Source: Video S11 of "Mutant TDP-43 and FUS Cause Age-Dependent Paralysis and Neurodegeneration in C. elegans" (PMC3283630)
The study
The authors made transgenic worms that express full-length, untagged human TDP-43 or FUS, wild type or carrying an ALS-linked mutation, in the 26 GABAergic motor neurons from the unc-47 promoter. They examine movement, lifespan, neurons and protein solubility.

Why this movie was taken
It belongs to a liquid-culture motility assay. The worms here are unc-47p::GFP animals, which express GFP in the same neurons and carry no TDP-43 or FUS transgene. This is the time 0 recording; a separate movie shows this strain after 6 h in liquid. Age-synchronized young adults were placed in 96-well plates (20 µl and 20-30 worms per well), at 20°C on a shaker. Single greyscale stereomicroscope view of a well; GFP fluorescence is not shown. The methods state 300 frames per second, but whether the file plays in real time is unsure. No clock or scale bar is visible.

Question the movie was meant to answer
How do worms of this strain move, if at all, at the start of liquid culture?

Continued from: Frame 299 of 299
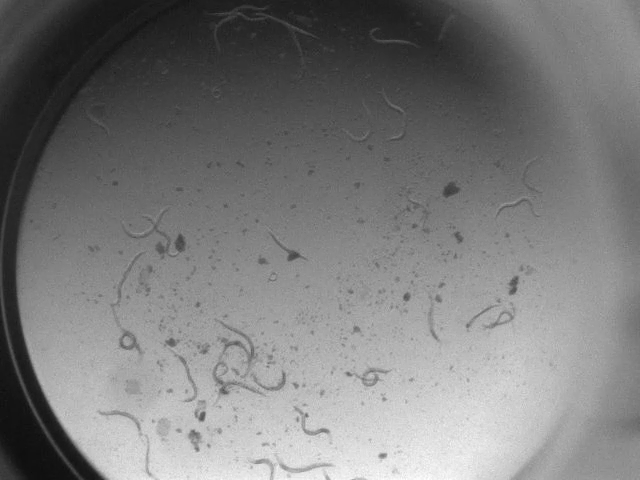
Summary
Each worm swims by contracting body-wall muscle on one side while the other side relaxes. Cholinergic motor neurons excite the muscle and GABAergic D-type neurons inhibit the opposite side. In this movie, that alternation is already under way by frame 11 and continues to frame 299, about 10 s if playback is the inferred 30 frames per second. The steadiest swimmer, which starts in the upper middle and ends right of centre, completes a cycle in 13-14 frames at first, a little over two per second; others take about 15-17, and slow ones 20 or more. Neighbours keep different phases, and some bends reach one end of the body before the other (frames 146-155, 289-299), consistent with a travelling wave in each animal's own circuit. Proprioception probably helps to carry it.

Many worms also coil, and most coils that could be followed released: a spiral over frames 240-256, and a small worm right of centre that was looped for most of the first 180 frames. At least three animals hold one pose throughout: the lower S-shaped worm, an arched worm beside the lower-left cluster and a nearly straight one at the lower edge. Others, including the arched right-hand worm, change shape only slowly. Most rapid swimmers keep going, but the right-of-centre swimmer slows to 18-19 frames per cycle by the end, and a lower-left one changes from alternating bends to slow S and hook shapes after about frame 150.

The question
At the start of liquid culture, unc-47p::GFP worms swim by vigorous thrashing, with alternating C- and S-shaped bends and frequent coils. Most travel little, though the upper-middle swimmer covers about two body lengths. A minority stay nearly still. The movie answers clearly that they move and how: see frames 11-39 for the first repeated reversals, 201-232 for regular cycles, and 289-299 for persistence to the end. It answers only partly how fast and how uniformly. The true frame rate is unconfirmed, although swimmers in the companion N2 time 0 movie cycle in about 15 frames, two per second at 30, and that well too has a few animals holding still. Overlapping and out-of-plane bodies prevent a full count. This movie cannot show decline by 6 h; swimmers still thrash in the 6 h movie, but a fair comparison needs counts. Subtle effects of GFP would need matched scoring against N2.

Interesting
1. At least three worms hold one pose while neighbours thrash. This could be quiescence, injury or death. In other work, worms in liquid alternate between swimming and resting over minutes to hours, resting in a sharply bent posture (PMC7478975), and activating RIS stops locomotion while body posture is kept (PMC6736843). I am confident of the stillness, not its cause. Gentle touch, longer recording and calcium imaging of muscle and RIS would separate these.

2. Coils are sometimes held for longer than a swimming cycle, one of them for most of 180 frames, then release quickly (about four frames) or slowly (about 16). One-sided excitation may outlast its usual switch, or inhibition may be late; entanglement explains some cases. I am moderately sure these holds are real, less sure of the mechanism. Singly housed wild-type, unc-47p::GFP and GABA-deficient worms could be compared, with D neurons silenced optogenetically.

3. A swimmer's period can change within the recording. The worm left of centre shortens its cycle from about 21 frames (frames 1-102) to about 13-14 (frames 160-299), after a stretch of deep, irregular bends, while the upper-middle swimmer lengthens its cycle from 13-14 to 18-19. Fixed differences between circuits therefore cannot explain all of the spread; arousal, depth or contact with food might. I am fairly sure of the changes, not their cause. Tracking isolated worms at a verified frame rate, with and without food, would test this.

